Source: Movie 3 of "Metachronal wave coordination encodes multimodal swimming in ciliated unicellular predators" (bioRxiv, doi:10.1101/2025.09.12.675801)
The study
The authors film living Didinium nasutum, a single-celled ciliate that hunts Paramecium, with high-speed cameras, and compare how its cilia beat and coordinate with how the cell moves. The cell is nearly spherical, about 120 µm long, with a proboscis at its anterior end and two rings of cilia around the body: an anterior band just below the proboscis and a medial band at the midsection.

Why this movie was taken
It is part of the basic description of free swimming, with the cell seen from the side so that only part of each ciliary band is visible. One untreated cell swims in a drop of cereal grass medium in a glass-bottom dish. Single panel, label-free DIC microscopy, 40x objective, grey levels only, no fluorescent marker. Recorded at 1000 frames per second; the printed clock runs from 0 to 118 ms over 119 frames. Scale bar 30 µm.

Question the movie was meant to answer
How does the cell body move during free swimming, and what do the cilia of the two bands do meanwhile?

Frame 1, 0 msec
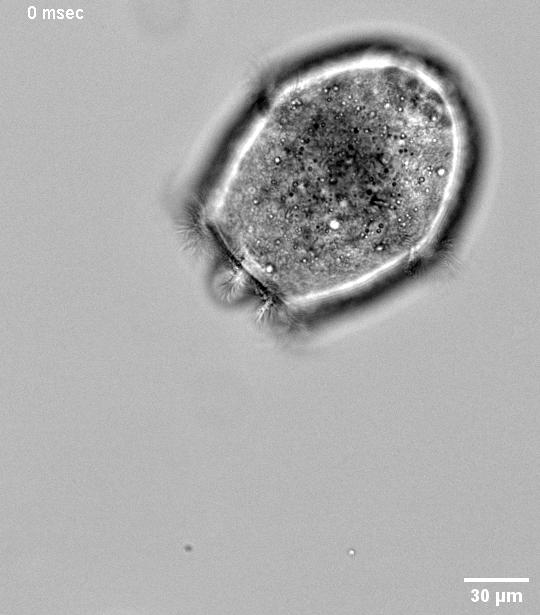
This Didinium swims with two belts of motile cilia around an otherwise mostly bare body. In ciliates generally, dynein motors bend each cilium through a power stroke and a recovery stroke, and neighbouring cilia beat slightly out of phase, as a metachronal wave. Strokes directed rearward push the cell forward, an oblique stroke also spins it about its long axis, and calcium entry can reverse the stroke direction. At this size viscosity dominates and the cell hardly coasts, so its motion should follow ciliary force almost instantly. Filming at 1000 frames per second should resolve individual beats, typically tens per second in ciliates, and let body motion be matched to both bands.

The cell now looks intact and uncontracted, with no prey in view. Its short proboscis projects from the flattened anterior face, and anterior-band cilia fan out around the rim, many angled forward beside the proboscis. Their tufts point in different directions, which fits cilia at different beat phases, though one still cannot separate recovery strokes from reversed beating. The medial band shows only as small tufts on opposite flanks, where it crosses the cell outline. Granules, probably food vacuoles and reserves among them, fill the cytoplasm and offer landmarks for detecting rotation. Swimming direction cannot yet be read.

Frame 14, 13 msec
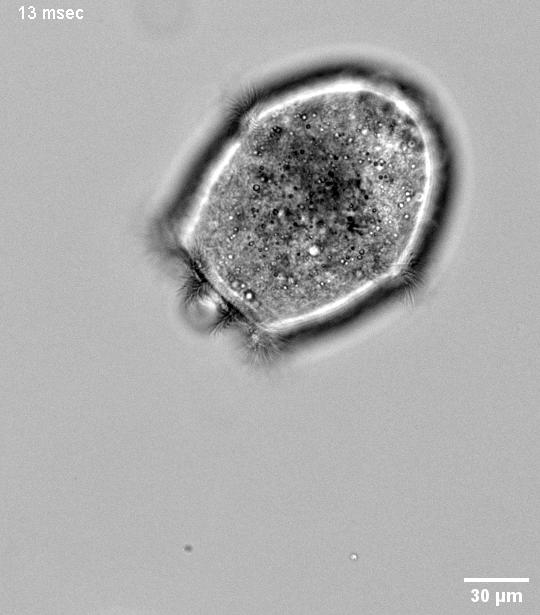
The Didinium is swimming forward, proboscis first, and is already rolling about its long axis. It advances about 15 to 16 µm in 13 ms, roughly 1.2 mm/s or some ten body lengths per second. One free particle stays put and another moves only about 2 µm, so the cell is not simply being carried by flow. Granules across the cytoplasm drift together nearly 3 µm sideways relative to the outline, toward one flank, and one near the posterior loses focus. Roll explains such a shared drift best, so the strokes are probably oblique and supply torque as well as thrust.

Along the anterior rim, tufts of extended cilia shift toward that same flank, clearly faster than the granules. The cilia are therefore not just being carried round with the body; the beat phase passes from neighbour to neighbour, as in a metachronal wave.

On the flank toward which the granules drift, medial cilia first lean outward and rearward, then fan outward and slightly forward. The opposite tuft rises as a forward fan, stands upright by about 8 ms and leans rearward by 13 ms, as expected of a power stroke. Because viscous drag would halt the cell almost at once, its continuous travel suggests that such out-of-phase strokes keep thrust nearly constant.

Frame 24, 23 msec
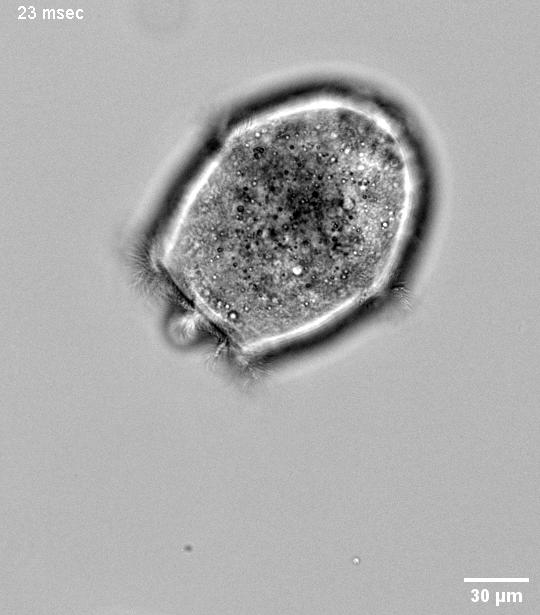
The Didinium keeps its thrust steady while individual cilia go through very different parts of their beat. It advances another 12 µm or so, proboscis first and nearly along its long axis, so speed holds at about 1.2 mm/s with no visible stall.

On one flank, the medial cilia swing from outward-and-forward to outward-and-slightly-rearward. This direction fits a power stroke, although neighbouring cilia passing through different phases could look similar. The opposite medial tuft, which stood out from the body, now barely projects and seems to lie closer to the surface. The two sides of the belt are therefore probably at different phases, which would smooth the total force. Anterior cilia still fan forward around the rim.

In the posterior cytoplasm, a round vesicle sharpens while a dark streak fades, consistent with slow roll or a depth change. One free particle ahead moves about 2 µm, probably in flow set up by the swimmer; the other stays put and may be stuck.

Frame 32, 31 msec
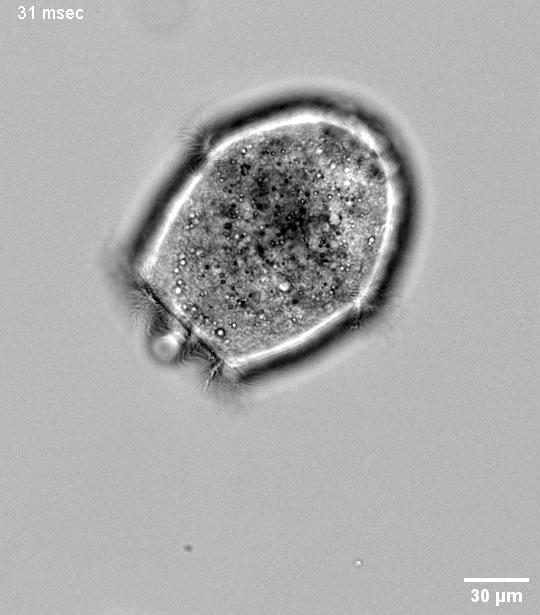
The Didinium keeps rolling about its long axis while it swims forward, so its cilia probably beat obliquely and supply torque as well as thrust. Granules advance about 10 µm in 8 ms, holding about 1.2 mm/s, and drift a further 1.7 µm or so sideways relative to the outline, toward the same flank as before. On the other flank, behind the anterior rim, a row of bright granules comes into focus, as expected if roll carries new cytoplasm into the focal plane. Streaming would have to be unusually fast to do this, though slight tilting may contribute.

The two visible sides of the medial belt change in opposite ways. The tuft that had nearly vanished spreads again in the last few milliseconds, first as a forward-pointing fan, about 25 ms after its previous one. The opposite tuft loses its outward fan, leaving short cilia angled outward and forward near the surface. The sides are thus at different beat phases, while speed stays steady.

Along the anterior rim, bunches of cilia keep travelling toward the flank to which the granules drift, at about 1 µm per millisecond, some five times faster than the granules. That is a metachronal wave running the same way as the roll.

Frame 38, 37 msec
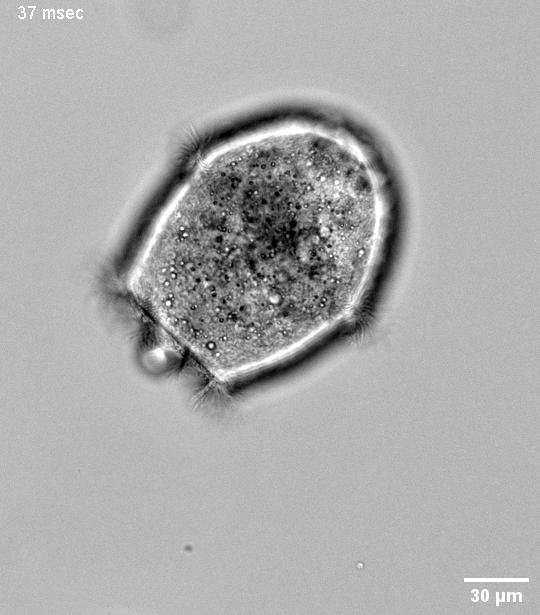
The Didinium holds its thrust while cilia on both flanks extend together. It covers another 7 to 8 µm in 6 ms, still about 1.2 to 1.3 mm/s and proboscis first, without a visible stall.

On the flank toward which the granules drift, where medial cilia had been short and angled forward, the tuft lengthens into a distinct fan pointing outward and partly forward. The opposite tuft stays spread while it turns from upright to outward and slightly rearward, so it is a few milliseconds further into its stroke. The two sides of the belt are therefore not locked in opposition, as the last interval alone might have suggested.

In the anterior band, the wave of extended cilia moves on along the rim, so at any moment some of its cilia point forward beside the proboscis while others splay outward at the edges. Spreading the beat out along the band in this way should keep some cilia in their power stroke at all times.

Granules lag the outline sideways by only about 1 µm, in the same direction as before, which fits continuing slow roll. The free particle ahead moves about 1 µm away, probably pushed by the flow around the swimmer.

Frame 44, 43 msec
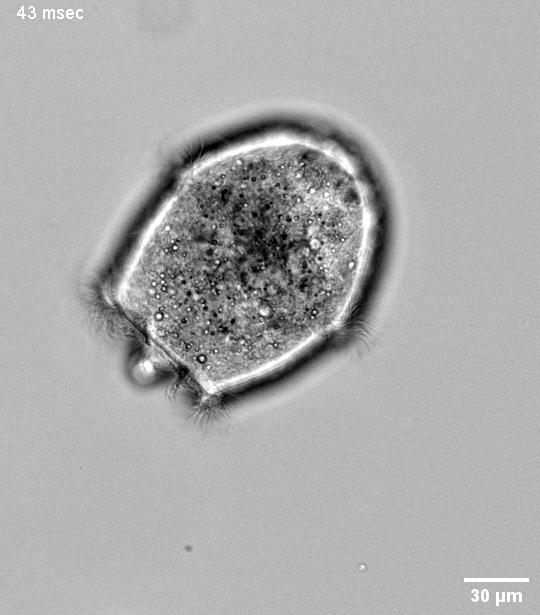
The Didinium keeps swimming at constant speed while the medial cilia on both visible flanks swing rearward, the direction expected of a thrust-producing power stroke. The flank that leads finishes first: its tuft, already spread and slightly rearward, stays up for about 3 ms, then drops until short cilia lean rearward close to the surface. The other tuft, which had only just re-erected, stays long and turns from outward and partly forward to outward and rearward. The visible sweep takes only a few milliseconds, although a shift in which cilia are in focus could add to the effect.

The body does not lurch with this sweep: it advances another 7 to 8 µm in 6 ms, still about 1.2 to 1.3 mm/s. Cilia elsewhere around the belts, out of view, are probably at other phases and keep total thrust level. Anterior cilia still fan forward and outward without a common swing, as expected while a wave runs along their band.

Granules again lag the outline sideways by about 1 µm, in the same sense as before, which fits continued slow roll.

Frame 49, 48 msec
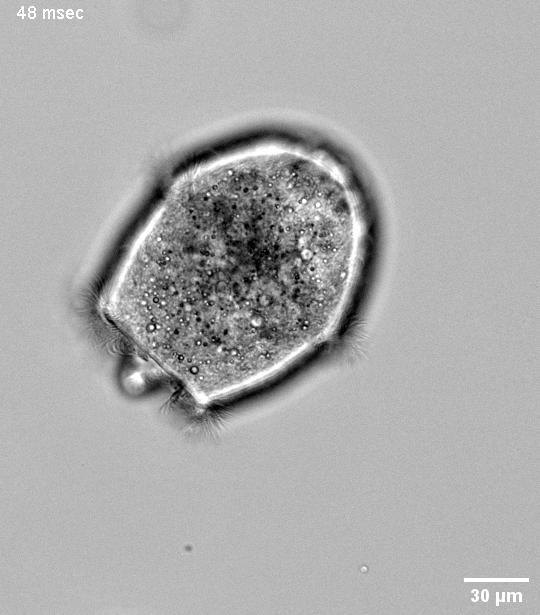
The Didinium keeps its speed constant while the medial cilia that swept rearward start to change phase, with the two flanks now doing different things. It advances about 6 to 7 µm in 5 ms, still near 1.2 to 1.3 mm/s and proboscis first. On one flank, the short rearward-leaning medial cilia fade within the first few milliseconds to a faint outward haze, as if they are recovering or have left the focal plane. The opposite tuft first stays compact and angled rearward, then opens over the last 2 to 3 ms into a broad fan with more cilia pointing straight outward, so it again holds several phases.

Anterior cilia also spread into wider fans at both edges of the rim, but without one shared stroke. The absence of any lurch again suggests that summed force, rather than any one tuft, sets body speed. Granules lag the outline sideways by no more than about 1 µm, compatible with slow roll but weak evidence on its own.

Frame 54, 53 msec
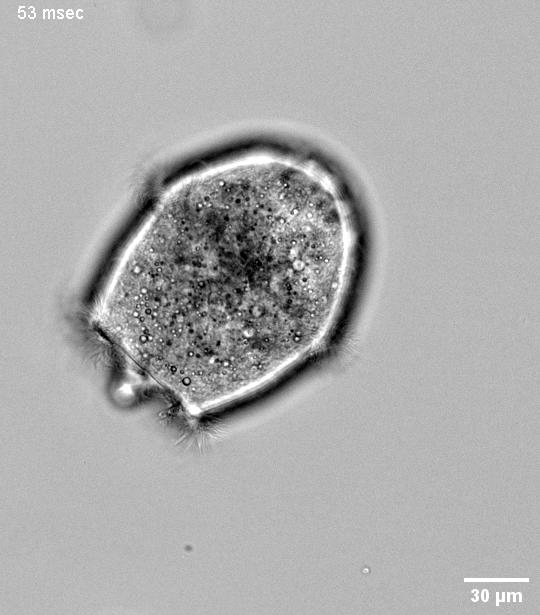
The Didinium holds its speed while the two visible sides of its medial belt exchange roles, so cilia at different phases still appear to share the work of propulsion. On the flank whose tuft had opened into a broad fan, the cilia shorten in view over 3 to 4 ms to a faint, low tuft, probably because they finish a stroke and fold back or leave the focal plane. On the opposite flank, the faint haze becomes a small tuft again, pointing outward and slightly forward, as expected before a power stroke.

At the anterior rim, the cilia arching beside the proboscis give way to straighter tufts, and those at one edge splay forward in a star-like spread, so neighbours there differ in direction too.

The body advances about 6.5 to 7 µm in 5 ms, around 1.3 mm/s, proboscis first. Granules lag the outline sideways by under 1 µm, but one behind the anterior rim sharpens, compatible with slow roll or a small depth change.

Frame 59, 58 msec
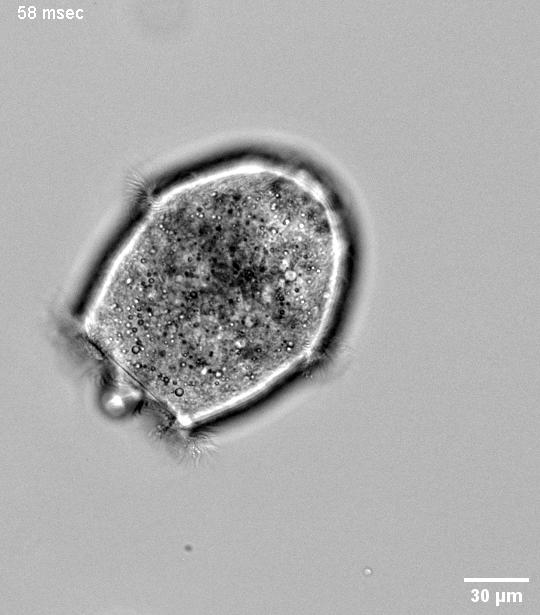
The Didinium starts a new stroke on the flank where a small medial tuft had just reappeared, while thrust from the whole cell stays level. Over 3 to 5 ms the short, forward-curved cilia there lengthen, straighten and rise into a crisp fan pointing outward, as expected when cilia leave recovery and enter the power stroke. The same flank raised its previous forward fan about 25 ms ago, so this is about one full cycle, some 40 per second, rather than a quick repeat. The opposite tuft stays low: its last rearward cilia fade, and only a few short, forward-pointing ones appear close to the surface at the end, so that side is several milliseconds behind.

At the anterior rim, the star-like spread becomes shorter and more curved, while the other edge blurs into a dense tuft. No common stroke is visible, because a metachronal wave keeps neighbouring stretches of this band at different phases.

The body advances about 6 to 7 µm in 5 ms, still near 1.2 to 1.3 mm/s. Granules lag the outline sideways by roughly 1 µm in the usual sense, which fits continued slow roll.

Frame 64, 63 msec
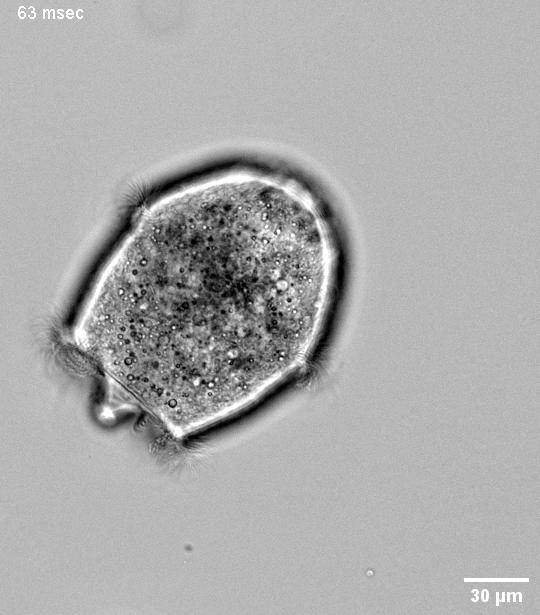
The Didinium keeps its thrust steady while its front end comes into the focal plane. The body advances about 6 to 7 µm in 5 ms, still near 1.2 to 1.3 mm/s. Over the last 3 ms or so, the rounded, blurred proboscis resolves into a cone with defined sides. The rest of the cell outline has been sharpening gradually too, so a slow change in depth or a small tilt accompanying the roll is likelier than active extension. That would suit a helical swimming path, but the interval is too short to show one.

On the flank that had just raised its fan, medial cilia stay erect throughout and come to span outward and rearward, with no completed sweep. On the opposite flank, short forward-curved cilia gather into a denser tuft near the surface, as expected shortly before a new stroke.

At one edge of the anterior rim, neighbouring cilia form a curved, evenly spaced series. The small, regular shifts between neighbours are what a metachronal wave should look like in close-up, and along this band the pattern keeps moving across the rim in the direction of the roll.

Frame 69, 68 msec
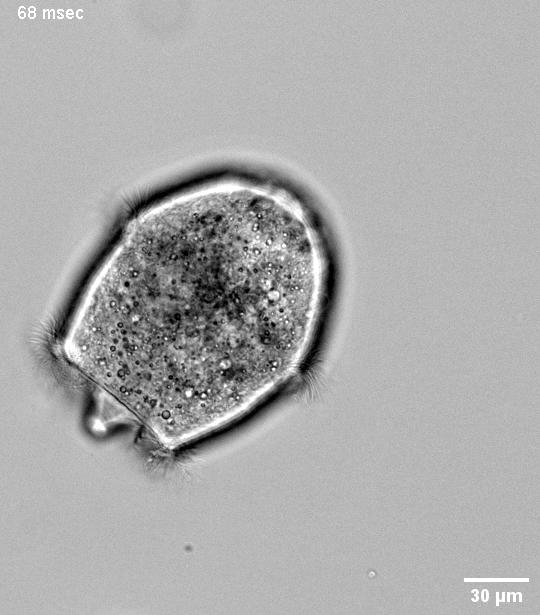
The Didinium's two visible medial tufts change roles again while the cell keeps swimming at steady speed, consistent with cilia around the belt sharing the work at different phases. On the flank that held an erect fan, the cilia lean rearward and thin over about 3 to 4 ms to a sparse, short tuft, probably as they finish their stroke or leave the focal plane. Opposite them, the compact forward tuft opens within 2 to 3 ms into a crisp fan of long cilia, pointing outward and partly forward. That suits the start of a power stroke.

At one edge of the anterior rim, the evenly spaced curved series gives way to cilia splayed outward and slightly rearward. This is what the passage of the wave should do at one place: each site runs through the beat phases in turn as the pattern travels on along the rim at about 1 µm per millisecond.

The body advances about 6 to 7 µm in 5 ms, about 1.3 mm/s. Granules lag the outline by roughly 1 µm, fitting slow roll. The proboscis stays a sharply defined cone, so its earlier change was not momentary blur.

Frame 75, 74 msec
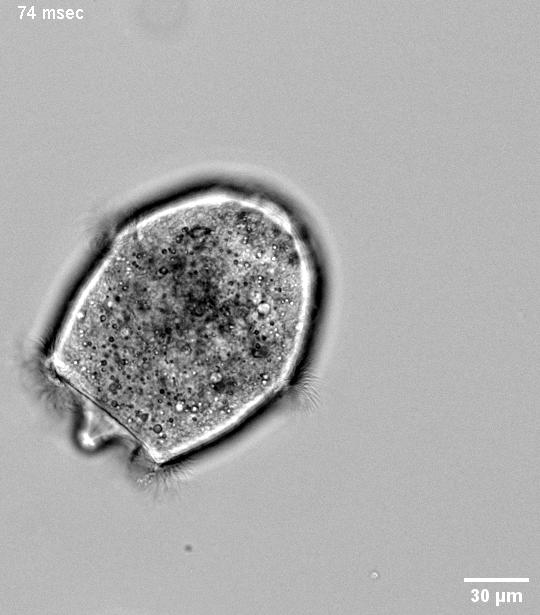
The Didinium drives part of its medial belt through what looks like a power stroke on one flank while the other flank's cilia drop from view, and thrust stays level. On the first flank, long cilia that pointed outward and partly forward turn over about 6 ms until most point outward, some slightly rearward, with curved tips. The gradual turn within a persistent fan suggests real bending more than cilia merely entering focus. Opposite them, an extended tuft keeps its shape for 2 to 3 ms, then shrinks to faint haze, probably by folding close to the body or leaving the focal plane.

Anterior cilia also differ between edges: one splayed tuft becomes blurred, while the other resolves into a clearer forward-and-outward fan.

The body advances 7 to 8 µm, about 1.3 mm/s, without lurching. Granules lag the outline sideways by roughly 1 µm and a posterior ring-shaped inclusion sharpens, both fitting continued slow roll. The free particle ahead moves over 1 µm farther away, again consistent with flow pushed by the swimmer.

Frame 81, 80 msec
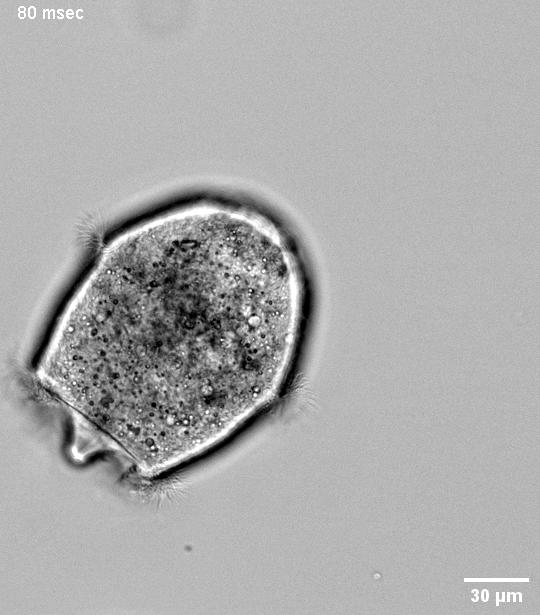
The Didinium begins another medial stroke on the flank that had just dropped from view, while the opposite flank finishes its own, without any change in thrust. On the first flank, the faint haze gains forward-curved cilia within 1 to 3 ms, and by the end these have lengthened and swung up into a crisp fan that points mainly outward. That order, forward and curved and then straight and upright, suits cilia leaving recovery and entering the power stroke. The rearward cilia last seen here about 5 ms ago belonged to the end of the previous stroke. From one forward fan to the next takes about 22 ms, close to 45 per second, so a full cycle explains this return without cilia merely taking turns in the focal plane. Opposite it, the long, curved fan loosens and fades, with cilia leaning rearward, probably late in their stroke.

The anterior band stays spread at both edges, blurred at one and clearer at the other, with no common swing.

The body advances about 7 to 8 µm in 6 ms, near 1.25 to 1.3 mm/s and proboscis first. Granules lag the outline sideways by roughly 1 µm, which fits the same slow roll.

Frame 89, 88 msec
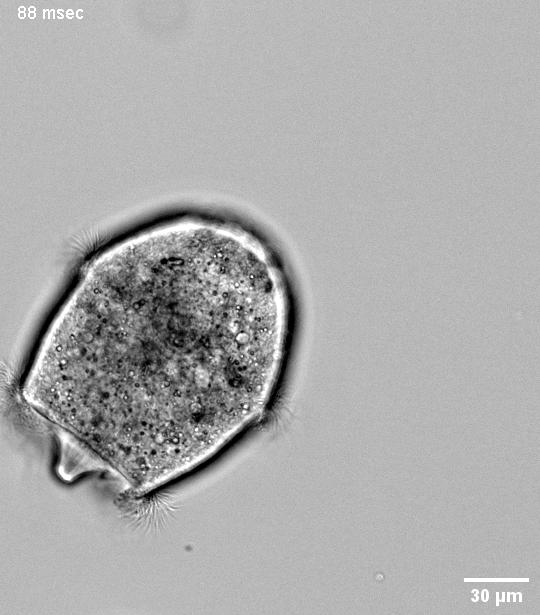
The Didinium keeps its thrust level while one medial flank completes a power stroke and the other prepares the next. It advances 10 to 11 µm in 8 ms, about 1.25 to 1.3 mm/s, proboscis first.

On the flank with the crisp upright fan, the cilia stay long and turn progressively rearward, ending as a broad fan that leans mostly outward and rearward. The cilia stay extended through the turn, as expected when they push hardest against the water. On the opposite flank, the last rearward cilia fade within about 3 ms, and a new, low-contrast set of short cilia then rises, pointing outward and forward. The two sides are therefore nearly opposite in phase here.

At one anterior edge, a short splayed tuft lengthens over about 4 ms into a crisp forward-and-outward fan and holds it; at the other, some cilia now curve rearward. No fixed timing between the bands is evident.

Granules lag the outline sideways by about 1.4 µm, fitting continued roll. One free particle moves over 1 µm away, while the other stays fixed even as the cell closes in, so it is probably stuck to the glass.

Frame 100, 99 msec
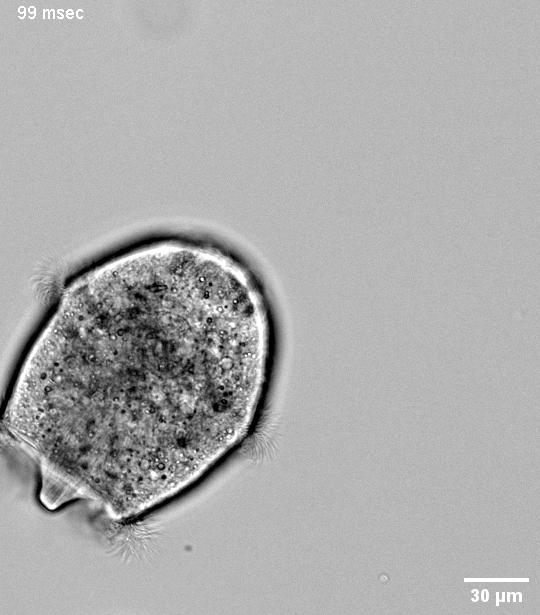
The Didinium goes on swimming forward at an even speed while its medial belt runs through recovery on one flank and the start of a stroke on the other. It covers about 14 to 15 µm in 11 ms, near 1.3 mm/s, with no stall.

On one flank, the rearward fan shrinks over 3 to 4 ms to a haze; then pale, strongly curved cilia come up on the forward side and grow into a forward-curling tuft. Curved, close-lying cilia suit the end of recovery, and the tuft returns about 22 ms after the last one of this kind. Opposite it, the faint forward tuft lengthens within about 5 ms into a broad, crisp fan that persists, with cilia ranging from forward to rearward, so it holds several phases at once.

At the still visible anterior edge, straight, spread cilia become shorter and more curved; the other edge is leaving the field, so its cilia can no longer be judged.

Granules lag the outline sideways by nearly 2 µm, and a posterior ring-shaped inclusion and a flank vesicle lose sharpness, fitting continued slow roll. The free particle moves about 2 µm away.

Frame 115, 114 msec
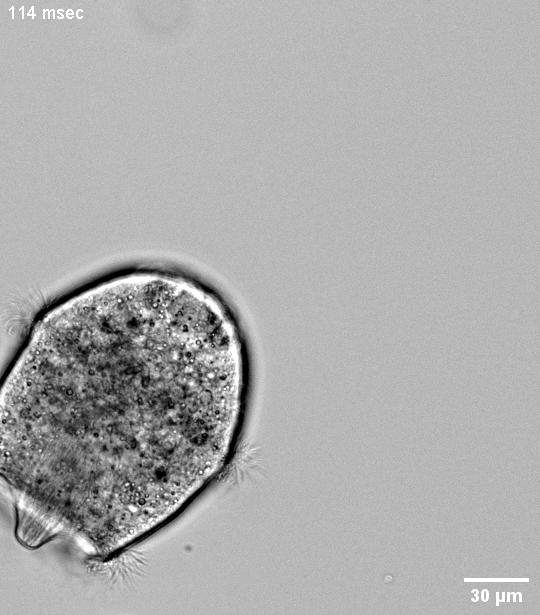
The Didinium keeps swimming and rolling without a pause while one medial flank carries a stroke from start to finish. The body advances about 19 µm in 15 ms, still near 1.3 mm/s, so the changing tufts again leave no clear mark on its speed.

On that flank, the forward-curled tuft straightens and stands upright by about 102 to 104 ms, leans outward and rearward until about 109 ms, and then thins close to the surface. From about 110 ms a new curled tuft forms on its forward side, while a few rearward cilia remain, so neighbouring cilia in one tuft are at opposite ends of the beat. On the opposite flank, the broad fan tips rearward by about 105 to 108 ms and thins on its forward side, then fills again with cilia of mixed directions. At the visible anterior edge, short, curved cilia become a broad fan.

Granules lag the outline sideways by a further 2 to 2.5 µm, and in the posterior cytoplasm an oval inclusion blurs while another, nearer mid-body, sharpens; both fit continued roll. The proboscis looks broader and shows lengthwise streaks. These may be rod-like internal structures such as toxicysts, the prey-capture organelles that Didinium discharges there on contact with Paramecium (PMC11077807), now coming into focus; this favours roll or tilt over active extension.

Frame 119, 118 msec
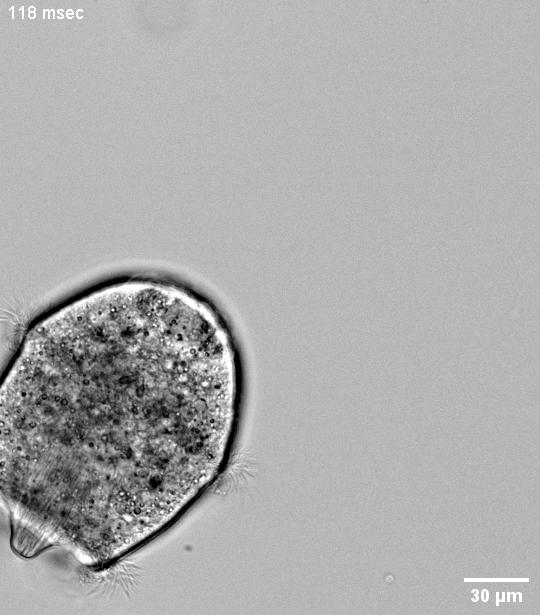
The Didinium ends the movie still swimming proboscis first under level thrust: it advances about 5 µm in 4 ms, near 1.2 to 1.3 mm/s. Four milliseconds covers only about a sixth of a beat cycle, and the cilia change accordingly little. On the fully visible medial flank, the mixed fan stays extended while new, curled cilia appear on its forward side, probably the next ones to start a stroke. The opposite tuft, at the edge of the field, lifts from a forward curl toward upright, and the anterior fan stays spread forward and outward.

Granules lag the outline sideways by a little under 1 µm, so the roll continues at its earlier pace. Fine parallel streaks sharpen in the cytoplasm behind the proboscis, perhaps rod-like structures running inward, although surface ciliary rows could look similar.

Over 118 ms the cell has covered roughly 150 µm without a visible stall, although individual medial tufts rose, swept rearward and dropped about every 22 to 27 ms. A metachronal wave running along the anterior band in the direction of roll, with the medial flanks cycling at different phases, explains this best. Fixed timing between the bands remains unproven from this side view.

